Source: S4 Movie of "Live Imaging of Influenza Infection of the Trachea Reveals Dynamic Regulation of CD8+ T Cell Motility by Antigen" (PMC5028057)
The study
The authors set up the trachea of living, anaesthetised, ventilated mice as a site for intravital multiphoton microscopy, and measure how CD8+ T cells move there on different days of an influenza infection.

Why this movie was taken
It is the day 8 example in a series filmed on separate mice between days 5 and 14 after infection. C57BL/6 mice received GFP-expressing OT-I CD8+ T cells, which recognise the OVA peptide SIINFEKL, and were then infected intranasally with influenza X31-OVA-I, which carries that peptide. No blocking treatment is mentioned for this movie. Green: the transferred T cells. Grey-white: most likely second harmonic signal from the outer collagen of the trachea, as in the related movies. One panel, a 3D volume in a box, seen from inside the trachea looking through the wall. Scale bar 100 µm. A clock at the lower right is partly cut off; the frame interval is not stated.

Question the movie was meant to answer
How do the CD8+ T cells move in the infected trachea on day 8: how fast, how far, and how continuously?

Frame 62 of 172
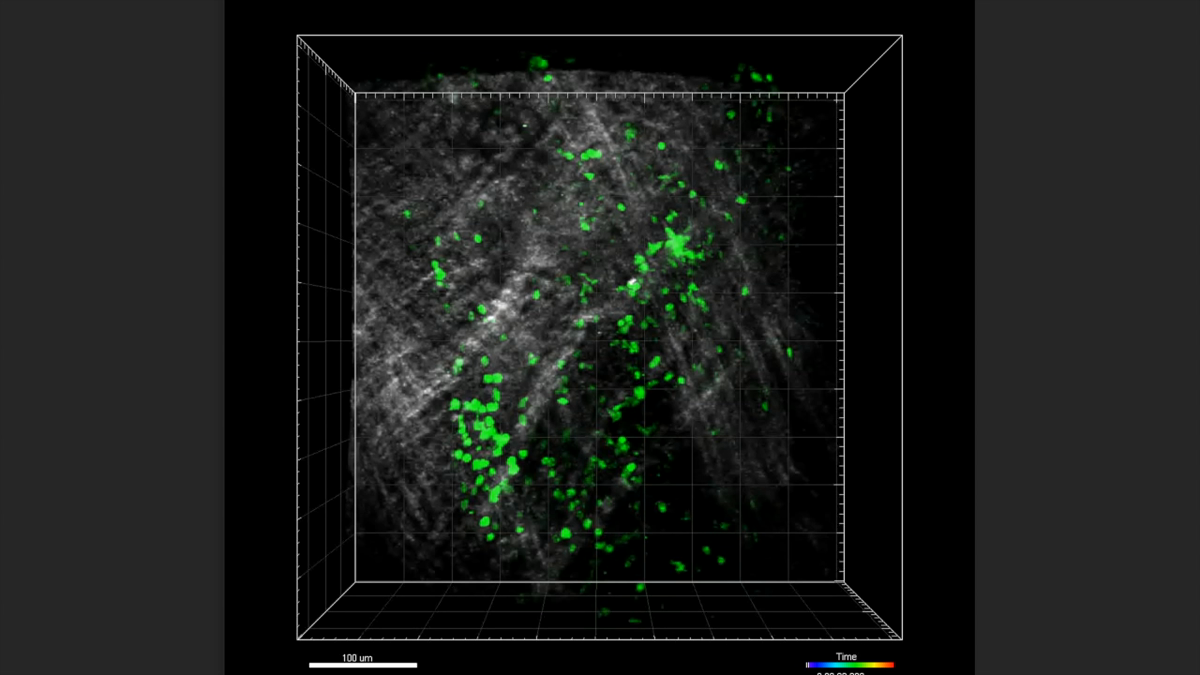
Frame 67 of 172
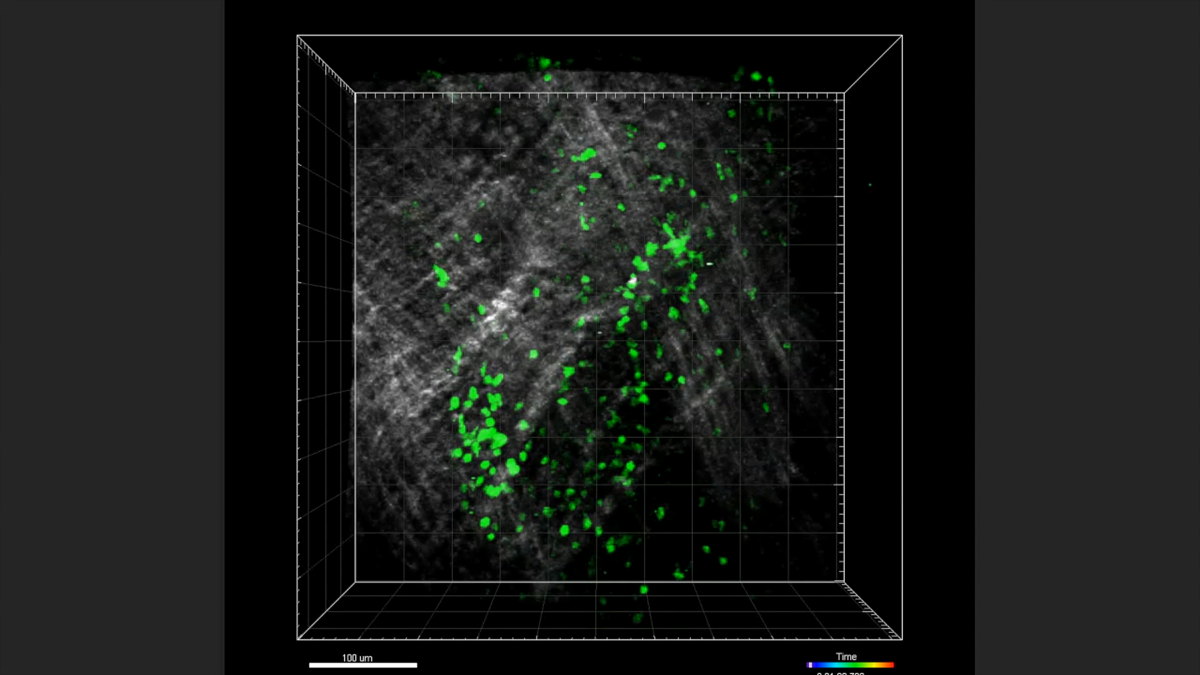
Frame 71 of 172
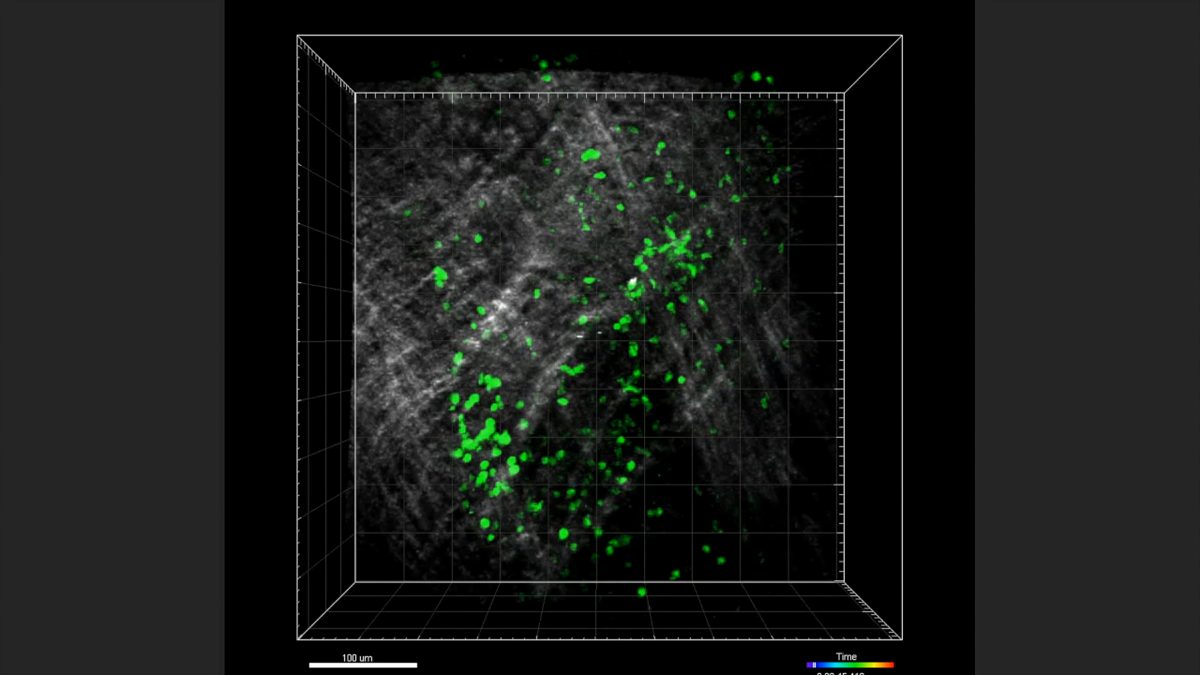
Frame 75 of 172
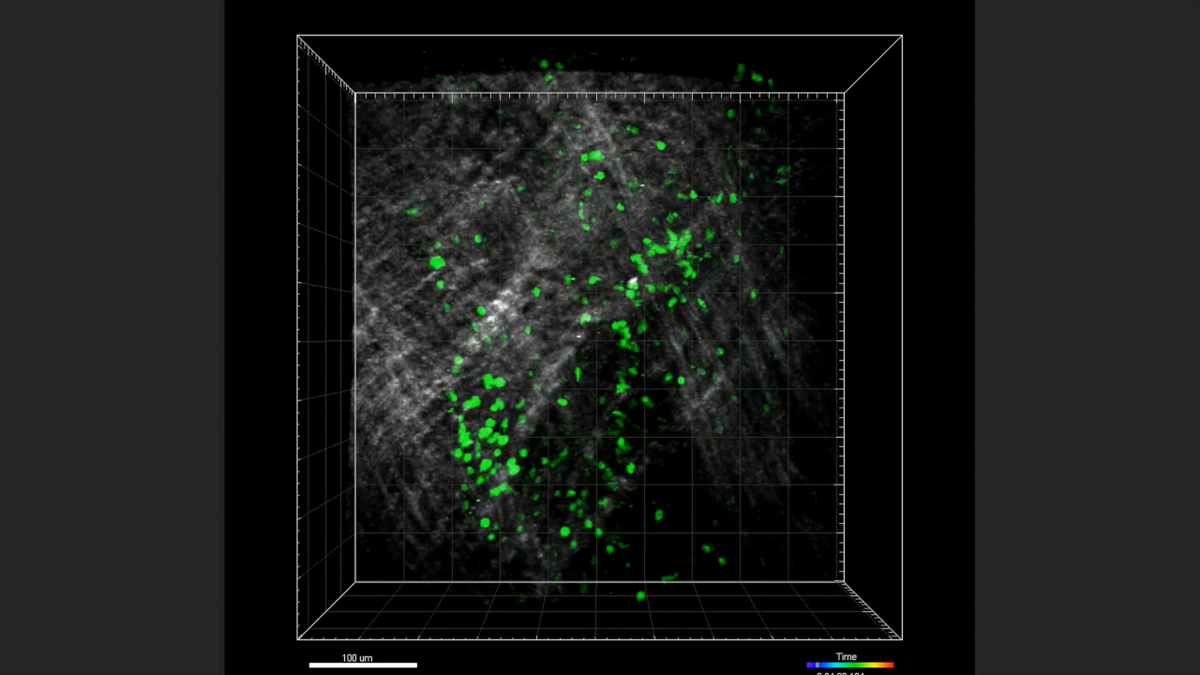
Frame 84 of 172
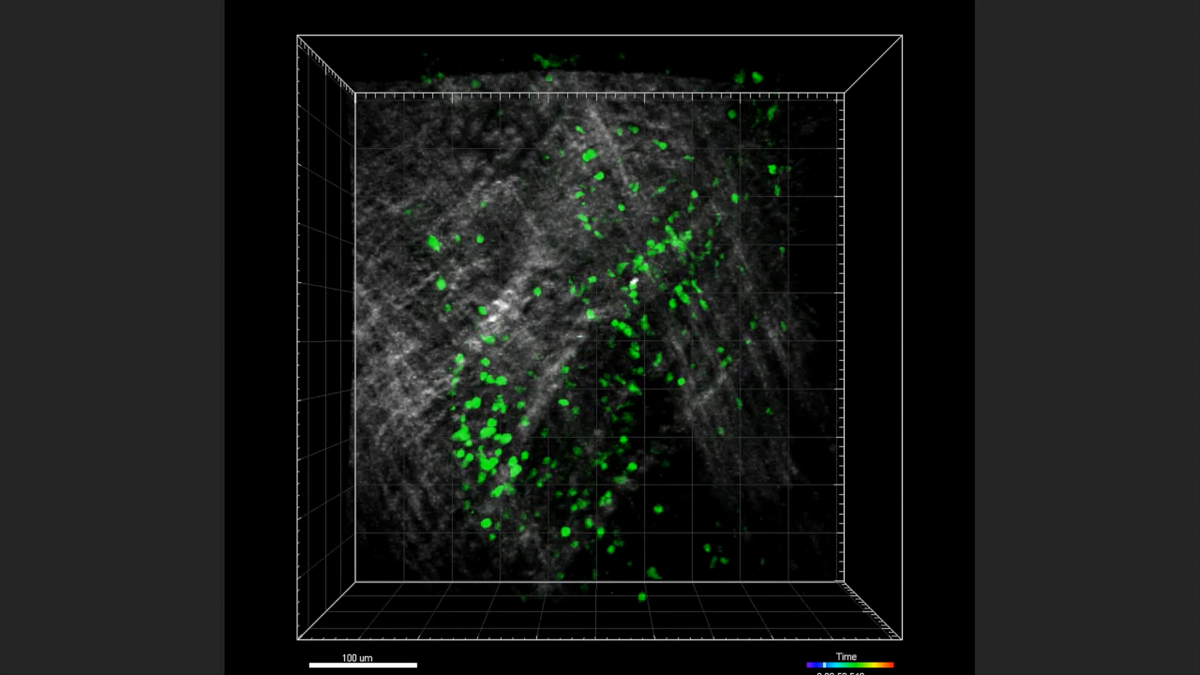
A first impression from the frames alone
T cell motility falls about tenfold across the field during one recording. Seen in frames: my earlier measurements had about 30% of paired cells shifting more than 5 µm per 83 s step at the start and about 3% at the end, while the collagen stayed equally steady. The arrangement hardly changes from about frame 118 to 170, whereas clusters visibly rearrange between 62 and 101. Established: day 8 cells in this model are generally slow and confined. Inference: a state change within half an hour is too fast for progression from one infection day to the next. It could be antigen or adhesion arrest, or a response to laser dose, local temperature, oxygen or blood flow. Pooling whole tracks for one day would hide it and could bias day-to-day comparisons.

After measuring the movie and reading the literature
T cells slow down while being filmed
In one day 8 mouse, virus-specific T cells across the filmed patch of trachea slowed by more than half within about 20 minutes (80 of 100 cells followed throughout were slower at the end), so the speed given for that recording depends on when in it the cells were measured; the cause is unknown.

Virus-specific T cells in this day 8 trachea slow down while they are being watched. What causes it cannot be tested here: no temperature, oxygen, perfusion or laser record comes with the movies, no fresh field was filmed, and the view is a projection.

What is seen is firm. The film holds 26 time points, 82.7 s apart. Of 100 cells followed throughout, 80 were slower at the end, their mean step halving, and all 16 local windows slowed. Cells that had left their place by the next time point fell from 265 of 605 to 190 of 1389. Mean projected speed fell from 2.5 to 1.1 µm/min. Depending on the measure the fall is two- to fivefold, not tenfold. It follows a plateau of about seven minutes. Collagen stays equally steady, dimming the early frames does not reproduce it, and artificially moved cells are detected.

The other movies allow no simple rule. Day 6 slows (93 of 127 cells), day 10 weakly (60 of 77), day 9 does not (24 of 43), and day 7 speeds up. A second day 8 movie slackens slightly mid-way and recovers. So recording does not always stop cells; each movie is one field, presumably one mouse.

The source paper half-contains the result. Fig 7C plots velocity over 25 minutes in day 7 mice given an antibody that blocks the recognised peptide: it falls from about 3.5 to 1.1 µm/min at 37 °C, but not at 35 °C with the objective warmer off. The authors ask whether warming affected the blockade. The untreated day 7 control is flat, which speaks against a general session effect, although those cells were already slow. S1 Fig is a static day 8 explant and does not bear on timing. The same laboratory later found that this antibody lowered velocities on days 7 to 9, so its effect is unsettled.

Inference: a session-related change acting on cells prone to arrest, about 0.5; antigen or adhesion arrest unrelated to imaging, 0.3. Motility loss with low oxygen is known in tumours. What remains new is a similar within-session fall where no blockade is mentioned, clearly in two movies. In at least this recording, whole-track averages like those in Figs 4 to 6 would mix two states. Decisive test: once cells have slowed, move to a fresh field in the same mouse, with the objective warmer on and off.

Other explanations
1) Antigen- or adhesion-driven arrest unrelated to imaging (0.3). For: day 8 cells are slow and often arrested in this model; S1 Fig shows day 8 CD8 cells in and under the epithelium, where antigen-bearing cells may be; the second day 8 movie keeps moving. Against: all 16 windows slowing in the same half hour is odd for independent encounters; antigen-bearing cells are not visible. 2) Whole-animal drift not tied to imaging, such as oxygen or blood pressure (0.15). PMC6423744 shows T cells slow below 5 mmHg oxygen and recover in minutes; mice here breathed 100% O2 with saturation >95%, local pO2 unknown. 3) Depth drift, bleaching, settling, survivor bias (0.05). Against: steady SHG, dimming test, paired cells, detection strength flat. Slow depth change is not fully excluded in a projection.

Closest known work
PMC5028057 (opened; source) is nearest: Fig 7C has a within-session fall of similar size and duration, in antibody-treated day 7 mice at 37 °C. Left as new: the same kind of fall in one day 8 recording with no blockade mentioned (80 of 100 cells), and a smaller one in day 6 (93 of 127). PMC7444504 (passages read; same laboratory, 2020): blocking this peptide/MHC decreased velocities on days 7-9; no session-time plot or within-recording slowing in the passages read. PMC6423744 (passages read): T cell speed follows local oxygen within minutes, in bone marrow leukaemia and lung tumours. PMC6718468 (passages read): leukocyte speed plotted during local heating; neutrophils speed up at 42 °C; no T cell result in passages read. PMC4431811 (passages read): notes that temperature, oxygen and oversampling of slow cells affect motility measures. Other search hits were judged from titles and openings only.

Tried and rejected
Bleaching or dimming, lateral drift, survivor bias, wrong links (flipped null, two caps, mutual nearest neighbour), repeated frames and unequal clock steps were tested and do not account for the fall. Rejected claims of mine or of the first reader: 'tenfold' (2- to 5-fold); slowing from the very first step (about 7 min plateau); slowing in days 9 and 10 alike (day 9 is not significant by paired cells, 24 of 43); a sweep of arrest across the field (half-time against x rho 0.51, p 0.04; y p 0.34; 16 windows, two tests; dense left group earliest, star region latest, too weak to claim); a universal imaging arrest (day 7 and S13).

